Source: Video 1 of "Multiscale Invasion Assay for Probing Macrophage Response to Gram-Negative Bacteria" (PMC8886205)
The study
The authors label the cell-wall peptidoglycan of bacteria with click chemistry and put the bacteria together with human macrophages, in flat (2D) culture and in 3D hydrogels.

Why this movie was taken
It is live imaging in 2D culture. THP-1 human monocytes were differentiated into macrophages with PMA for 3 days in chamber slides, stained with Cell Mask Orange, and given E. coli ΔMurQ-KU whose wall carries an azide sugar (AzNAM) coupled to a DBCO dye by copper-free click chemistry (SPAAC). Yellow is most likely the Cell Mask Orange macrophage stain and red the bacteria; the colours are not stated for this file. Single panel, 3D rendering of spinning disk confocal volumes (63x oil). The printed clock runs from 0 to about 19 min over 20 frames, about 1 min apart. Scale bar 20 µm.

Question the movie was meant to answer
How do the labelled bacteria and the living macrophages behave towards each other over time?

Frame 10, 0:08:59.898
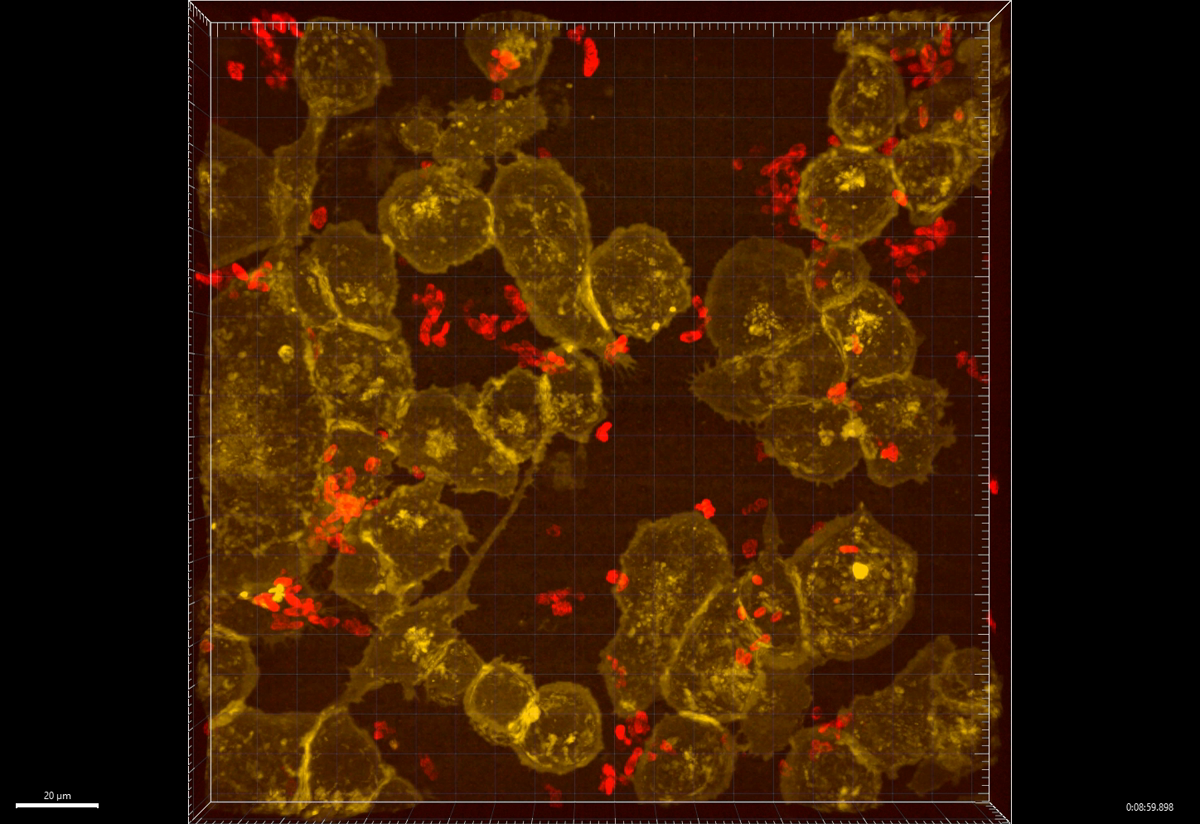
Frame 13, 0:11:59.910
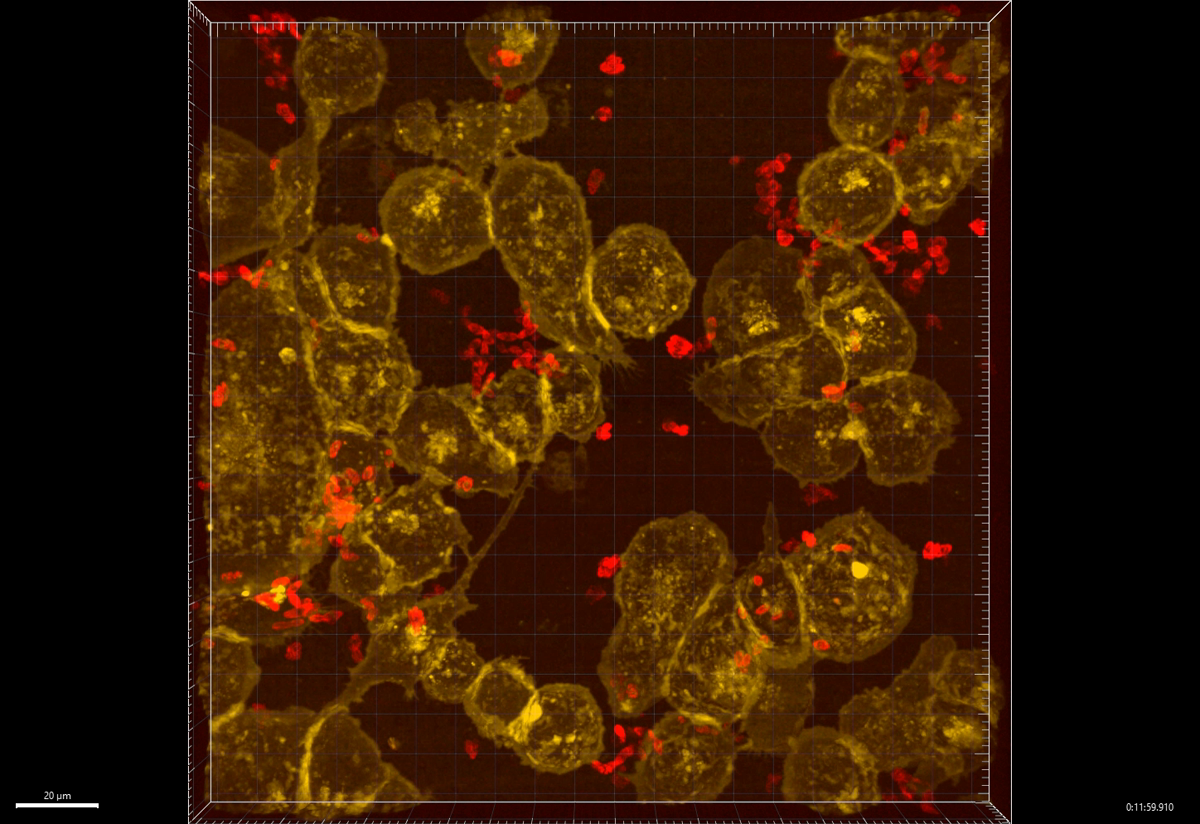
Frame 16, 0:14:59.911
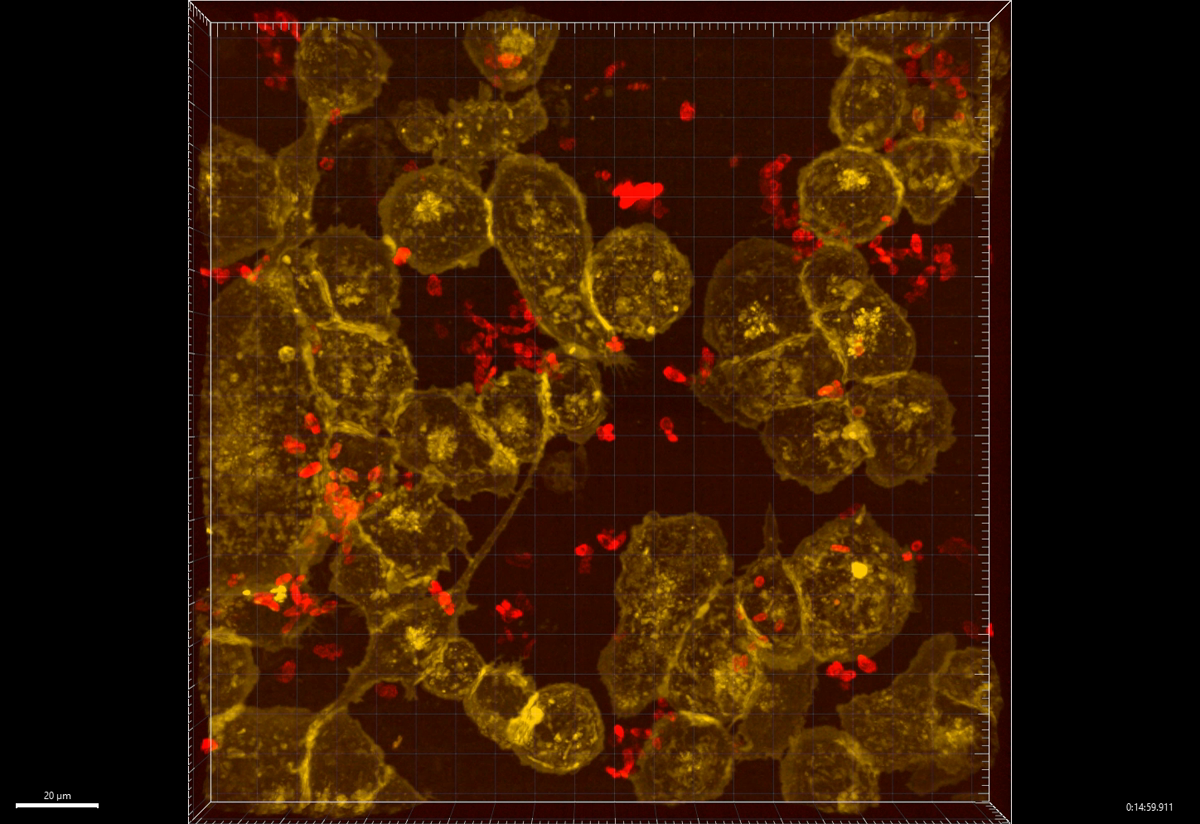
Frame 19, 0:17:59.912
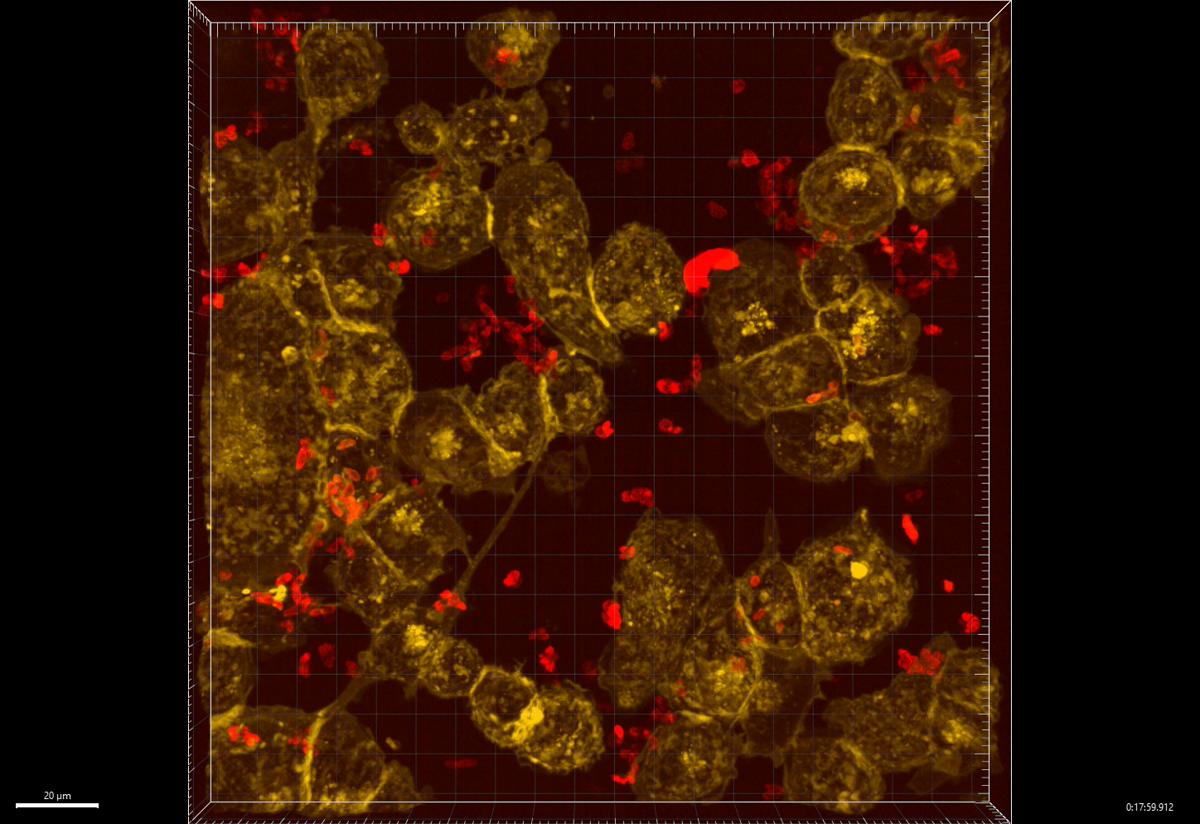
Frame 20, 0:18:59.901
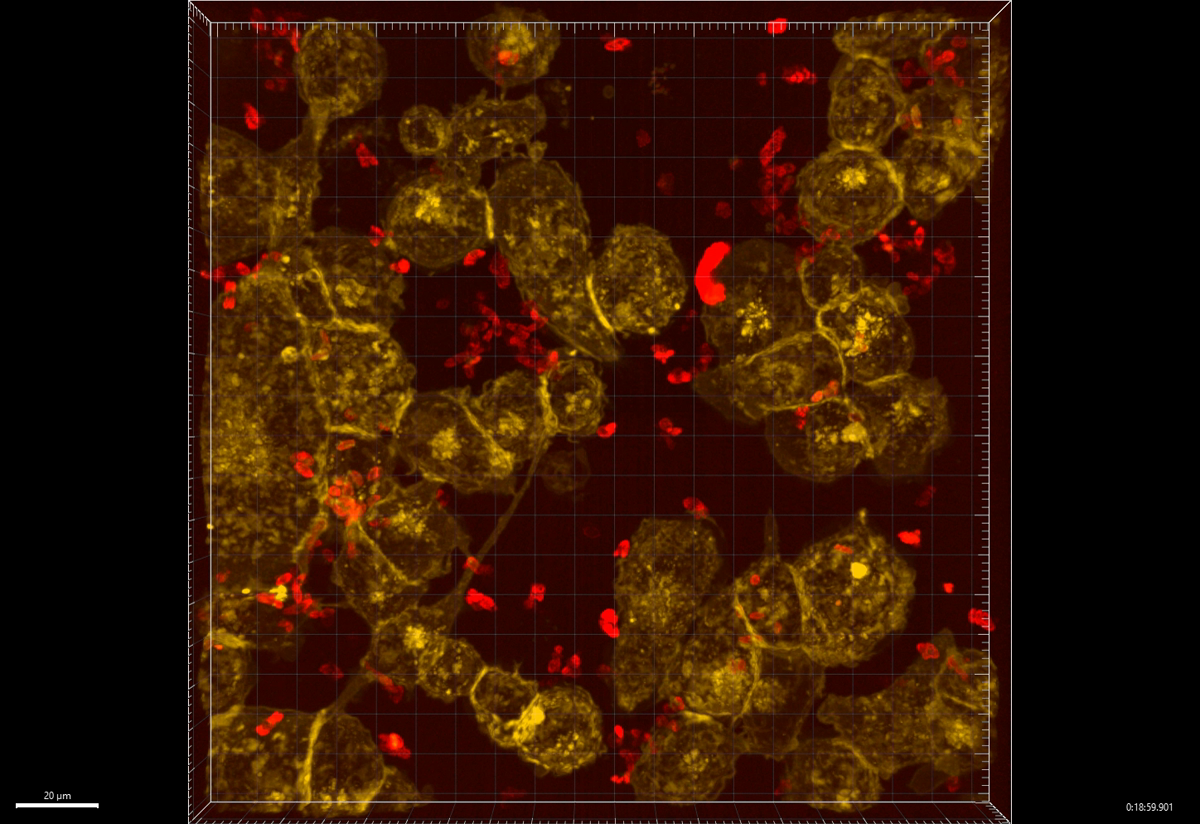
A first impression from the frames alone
A small rod group stays fixed on bare substrate for about 8 minutes, showing that immobility does not require a macrophage. Seen: a short rod pair or small clump on open substrate keeps nearly the same position from frame 12 to 20, with only small rotations, while other free clumps pass by. The clump just outside the small macrophage is similarly fixed from about frame 9. Inference: bacteria can stick to glass, adsorbed protein or an unstained cell remnant. This is an internal control for the movie: holding position over a macrophage is weaker evidence of receptor binding or uptake than the notes assume. It also gives a bleaching reference not exposed to phagosome chemistry.

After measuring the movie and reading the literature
Bacteria stuck between macrophages, beside stained debris
Two bacterial objects, one pair for about 7 minutes and one small object for the whole 19-minute film, stay in place on the open floor away from any macrophage, but both sit beside macrophage-dye-stained material, so staying put does not prove a macrophage holds them, and truly bare floor is not shown to hold them either.

The tests that would settle the cause could not be run: there is no macrophage-free well, raw z-stack or passivated floor. What follows is one field of view.

The reader's pair is real. It reaches the open floor by frame 12, shifts about 3.4 µm, then keeps its place in 8 of 8 frames, 13 to 20, about seven minutes, while field drift is 0.3 px or less. It is not quiet: its axis swings 64 and 52 degrees between successive frames while the dim lobe moves about 1 µm. A small contact with the rest free to swing fits this, but the contact is not seen.

A second open-floor object, missed by the reader, stays at (738,165) in all sampled frames from 1 to 20. These are the only 2 of 209 open-floor track fragments lasting six frames or more. The reader's own second example touches a macrophage and does not count.

So immobility does not require a macrophage body. Yet it is commoner over cells: among objects of similar size, 90 of 185 keep their place to the next minute over cells, against 15 of 126 on open floor without the pair. The caution applies to single bacteria; it does not cancel the enrichment.

'Bare' is the weak word. Both floor-fixed objects have stained material beside them. The second carries a yellow body a few µm wide. The pair settles against a yellow speck present from frame 1 and stays within 0.3 µm of it. No sheet or fibre lies under the pair by a measure that detects a faint ghost cell. Against a causal role, a speck would fall this close by chance in 2-10% of placements depending on the brightness cut-off, and none of 14 other specks holds a bacterium for four successive frames. Plain adsorption to glass or protein therefore remains about as good. This movie has no clean bare-glass example.

The pair is no bleaching reference: it starts partly saturated and the imaged depth moves off the glass during the same minutes.

Video2 is a zoom of the same recording. Figure 5 shows only bacteria with macrophages, and the text read does not discuss floor-bound bacteria. The nearest paper opened films macrophages lifting floor-bound E. coli; tethered, jiggling bacteria on glass are also known. What is left as new is two objects beside stained material, a lead and not a result.

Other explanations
1. A thin macrophage process, unstained or outside the imaged depth (10-15%). Against: nothing under the pair when glass and filopodia are visible, frames 10-13. For: the imaged depth moves off the glass by frames 19-20 (gap green 19 in frame 10, 3 in frames 19-20; filopodia contrast 7.0 to 3.5), so one added late could be missed.
2. Different bacteria in turn at the pair's spot (3%). Against: same two-lobed form in 8 of 8 frames. Identity across 1-min gaps is still inferred.
3. Drift, repeated frames or rendering (1%). Against: no drift, moving neighbours, changing angle.
4. Held in a transparent clump or gel (2-3%): untestable.
Object 2 could instead be a dead-cell fragment or vesicle with a bacterium on or in it, settled or attached to the floor: not distinguishable here.
Bleaching reference: rejected. The pair is up to 12% saturated in frame 13 and falls to 0.60-0.75 in frames 18-20 while the depth shifts and the edge clump stays at 0.82-1.08.

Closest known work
PMC3791455 (passages opened), the nearest: macrophages lift off floor-bound E. coli in live imaging. Same: E. coli held on the floor beside macrophages before contact. Differs: floor coated to bind fimbriae, bacteria bound on purpose.
PMC5491521 (passages opened): bacteria on glass are held by reversible tethers and still jiggle. Same: attached yet mobile. Differs: mainly cocci, nanometre motion, no macrophages.
PMC8516577 (abstract only): E. coli strains differ in sticking to glass.
PMC6750930 (abstract only): macrophages leave membrane particles on the substrate; no bacteria in the opening shown.
Left as new: only that 2 of 2 floor-fixed objects in this one field sit beside stained material. No direct match was found in the searches, which were few.

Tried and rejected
Bleaching reference: saturation and depth shift. Second clump as bare-floor control: touches a macrophage. Lamella under the pair: not found. First speck chance of 1.4%: withdrawn, replaced by 2-10%. Specks as general bacterial traps: 0 of 14 others. Clump size as the cause of higher staying over cells: the difference survives size matching. Fixed-box brightness of on-cell objects: undefined or erratic. Yellow index for object 2: hits grid lines. Group at (896,248), frames 12-20: a large chain close to cells (ring 0.17), not a clean case. Video2 as replicate: same acquisition.

